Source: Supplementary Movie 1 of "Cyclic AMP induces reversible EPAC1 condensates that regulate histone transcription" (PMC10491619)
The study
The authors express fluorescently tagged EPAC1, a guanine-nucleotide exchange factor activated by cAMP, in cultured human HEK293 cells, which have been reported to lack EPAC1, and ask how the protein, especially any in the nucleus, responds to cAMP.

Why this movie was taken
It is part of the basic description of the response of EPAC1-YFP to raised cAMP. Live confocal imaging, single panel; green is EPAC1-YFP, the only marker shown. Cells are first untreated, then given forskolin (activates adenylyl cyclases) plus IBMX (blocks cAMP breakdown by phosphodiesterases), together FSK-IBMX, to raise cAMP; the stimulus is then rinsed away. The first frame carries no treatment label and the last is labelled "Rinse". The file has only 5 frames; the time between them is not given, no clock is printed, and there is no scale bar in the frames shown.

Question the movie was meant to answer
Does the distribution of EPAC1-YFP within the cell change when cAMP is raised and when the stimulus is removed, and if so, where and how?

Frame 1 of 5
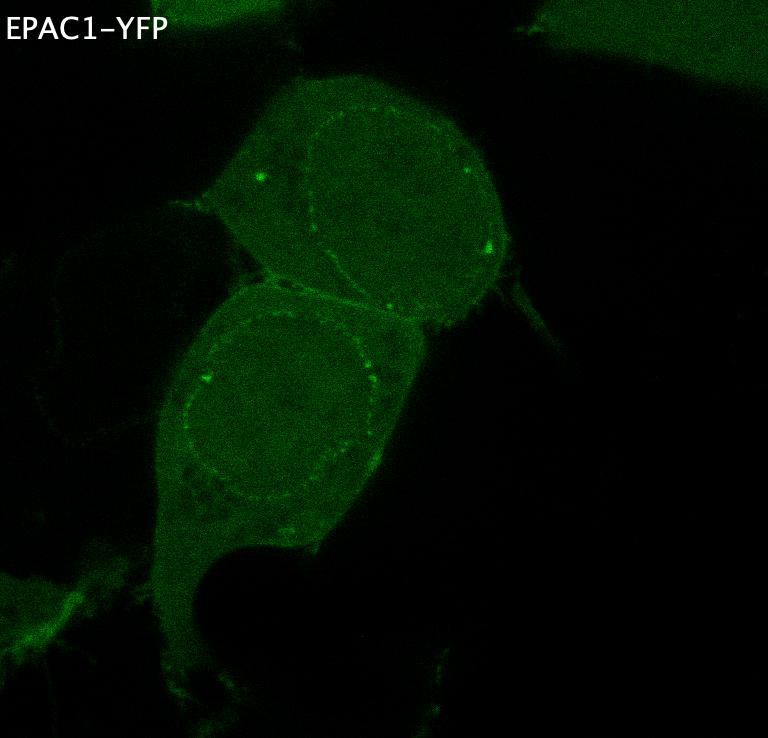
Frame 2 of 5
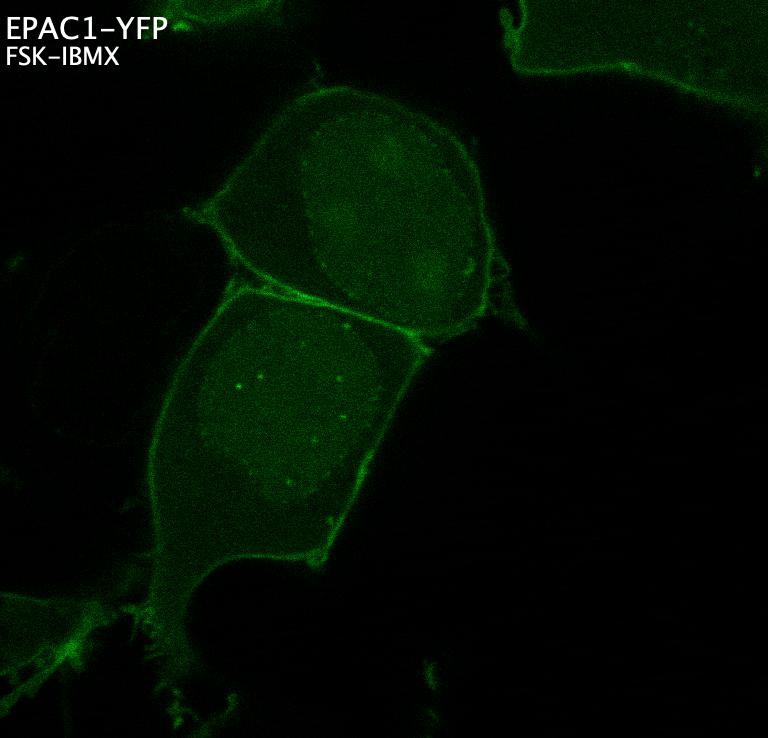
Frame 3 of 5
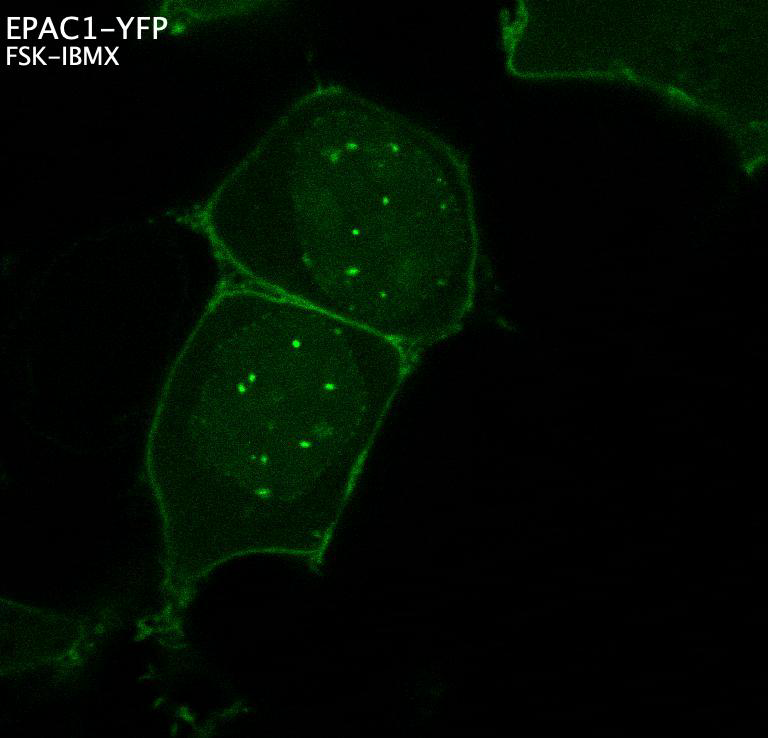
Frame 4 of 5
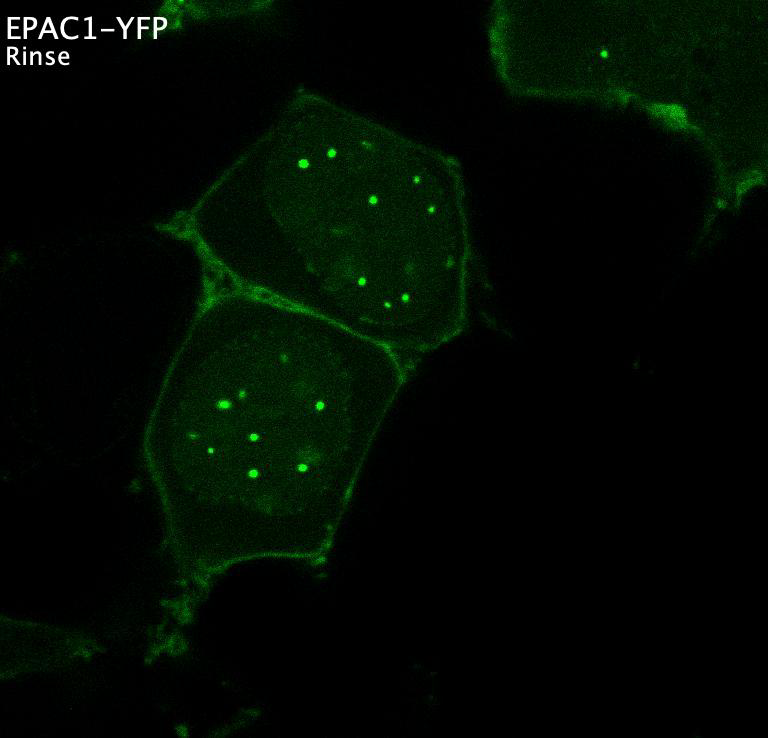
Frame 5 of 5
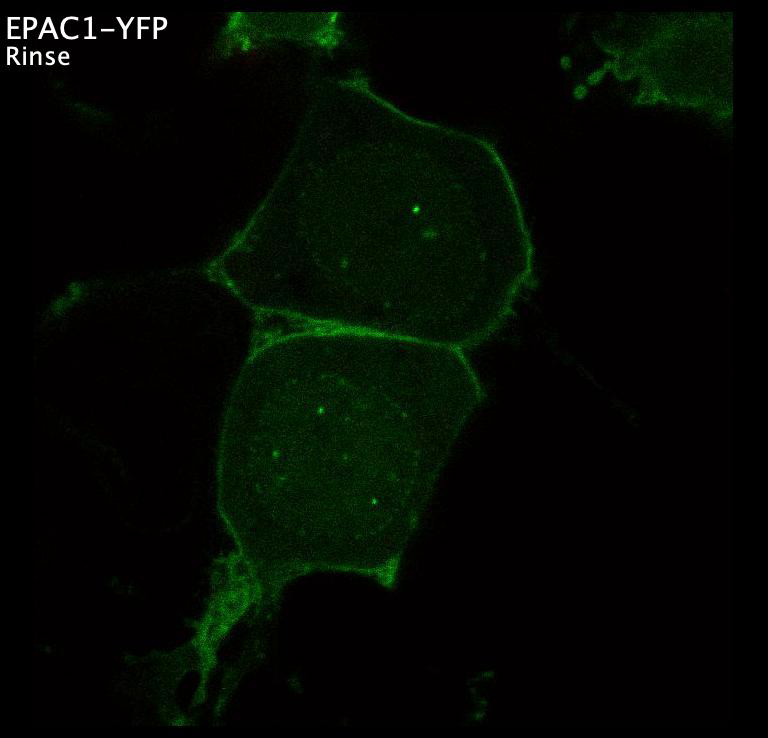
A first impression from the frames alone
The membrane pool is quick to form and persistent, while the nuclear foci are late to form and are lost first. Seen: the membrane outline is strong by frame 2, when foci are few or absent; foci peak in frame 4 and are mostly gone in frame 5 while the outline remains. Inference: the two assemblies may need different cAMP levels, with foci requiring higher occupancy and so forming later and dissolving earlier as cAMP falls, or the nucleus may see a delayed cAMP signal. Slow nucleation is an alternative for assembly, and stable lipid or Rap-linked binding for membrane persistence. The disassembly order is less secure, since my summary noted that the companion movie shows cytosol refilling while foci are still being lost.

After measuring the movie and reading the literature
EPAC1 reaches the membrane before nuclear spots grow
In five of five cells examined, tagged EPAC1 left the cytosol after cAMP was raised before bright nuclear spots gained most of their protein; after washout the spots shrank ahead of the membrane pool in three of four cells, but in the two cells followed with known times the membrane pool was also gone by 35 minutes.

The tests that would settle the cause, graded cAMP doses with compartment sensors and 3D sampling, cannot be run on these movies. What can be checked is the order of events.

On stimulation, EPAC1-YFP leaves the cytosol before nuclear foci gain most of their mass, in 5 of 5 cells. In Movie 1 at 5 minutes, rim over cytosol had reached 1.83 and 2.35 (from 1.12 and 1.24), while foci held 0.03% and 1.1% of nuclear signal, against 10 and 11% at 30 minutes. Mass lags more than number: the lower cell already had 8 small foci. In Movie 5 cytosol depletion is complete at frame 6; foci then jump from 2 to 14 and reach 8.7% by frame 11. In Movie 2's restimulation the lower cell had its full rim and a third of its foci mass at 10 minutes; the upper cell had most of its cytosol depletion and almost no foci. That upper cell's rim stayed flat, which counts against a rim-first reading there.

The washout half is weaker. The frame labelled 'Rinse' as frame 4 is printed in Fig. 1b as 30 minutes of stimulation. Frame 5 is the only washout frame, untimed and recentred. Foci fell to 28% and 18%; the upper rim persisted on one side only, and the lower rim fell to 34% by ratio or 58% by difference. In Movie 2 at 15 minutes the upper cell lost foci ahead (22% left, against 35-52% of rim), the lower cell did not clearly (39% against 36-47%), and the rim was gone by 35 minutes in both (times from Fig. 1g). So foci go ahead in 3 of 4 cells, but a persistent rim is seen in none of the two timed cells.

The simplest cause, untested, is that lipid binding is one step whereas condensates must saturate, nucleate and grow; abrupt onset in Movie 5 fits. A higher cAMP requirement for foci remains possible: membranes raise EPAC1's apparent cAMP affinity about 100-fold in vitro (PMC10338474). Against it, norepinephrine, with about half the cAMP response, still makes puncta. Delayed nuclear cAMP is unmeasured.

The source displays the order in Fig. 1b and calls the membrane move rapid and expected; I viewed Figs 1-2 and read the supplementary legends, and found no comparison of the two time courses. Membrane recruitment by cAMP is already known (PMC5093460). What remains is a modest measured lag already visible in the source figure.

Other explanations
Probabilities overlap; several can hold together. 
1) Different cAMP requirement (about 35%). For: membranes raise EPAC1's apparent cAMP affinity by two orders of magnitude in vitro, 29 uM in solution (PMC10338474); foci lost ahead in 3 of 4 cells. Against: norepinephrine giving about 50% of the FSK/IBMX cAMP response still gives puncta; near-equal decay in the Movie 2 lower cell; foci grew in the Movie 2 upper cell while its rim stayed flat. 
2) Delayed nuclear cAMP (about 10%). For: foci lag. Against: the source says cAMP enters the nucleus freely, and delay at washout should make foci later to go, which was not seen. Not measured. 
3) Lipid- or Rap-stabilised membrane pool (about 10%). For: Movie 1 upper cell; 58% of rim-minus-cytosol left in the lower cell. Against: rim gone by 35 min in 2 of 2 Movie 2 cells; in Movie 5 the rim/cytosol ratio drifts back to 1.03-1.05 by frames 19-20 under continued stimulus while foci stay. 
4) Focus, recentring and shape change in Movie 1 frame 5 (likely contributes, about 60%). For: black margins, changed outline, one-sided rim. Against: foci loss repeats in Movie 2. 
5) Foci missed in one optical plane at frame 2 (about 5%): the order repeats in other cells.

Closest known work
Nearest: PMC10491619 (source, text partly read, Figs 1-2 viewed): same cells and images; shows the order, does not quantify or discuss the lag. Left as new: only the measured lag and co-decay, and the frame 4 label conflict. 
PMC10338474 (opened, passages): membranes raise EPAC1's apparent cAMP affinity by two orders of magnitude; same prediction that a membrane pool responds to lower cAMP; differs in being liposome biochemistry, no nuclear condensates in the passages read. 
PMC5093460 (opened, passages): cAMP agonist drives Epac1 to the plasma membrane, R82/phosphatidic acid; same membrane arm, no condensates in the passages read. 
PMC11335207 (opened, passages): EPAC1 nuclear condensates in heat shock; no membrane comparison found. 
Yang et al. 2022, Science Advances, 10.1126/sciadv.abm2960 (not opened; known from the peer review file): cAMP-induced EPAC1 nuclear condensates; any kinetics unchecked. 
PMC3169605 (search entry only): slightly higher cAMP response at the plasma membrane than in cytosol in HEK293.

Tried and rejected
Rejected the 'Rinse' label of frame 4: Fig. 1b puts it at 30 min of stimulation. Rejected uncorrected absolute intensity, since mean green falls from 12.7 to 7.5. My earlier reading that membrane and foci simply decay together was too strong: it used the rim/cytosol ratio, and rim minus cytosol leaves more membrane signal (58% in Movie 1 lower cell), so I report both. Subcortical strip as cytosol reference in the Movie 2 upper cell looked unreliable at 20 min; a larger patch gave nucleus/cytosol 1.31 at 10 min, about 74% of the 35 min change, with foci at 0.05%; the flat strip result is nevertheless reported as counter-evidence. Movie 5: rim noisy (1.2-1.6); arrows drawn in frames 12-15 may inflate foci there (12.4% at frame 15), so growth is quoted only to frame 11; after frame 15 foci excess falls to 9.2% and nucleus/cytosol drifts from 1.62 to 1.34-1.40 with shape change. Foci counter control: 0 in Movie 5 frames 1-5, 14-25 from frame 7; 0-2 at 60 min washout in Movie 2; but 4 envelope spots per nucleus in Movie 1 frame 1. Not run: 3D sampling, dose, sensors (no data). PMC9037002, a guess for Yang et al., was unavailable.

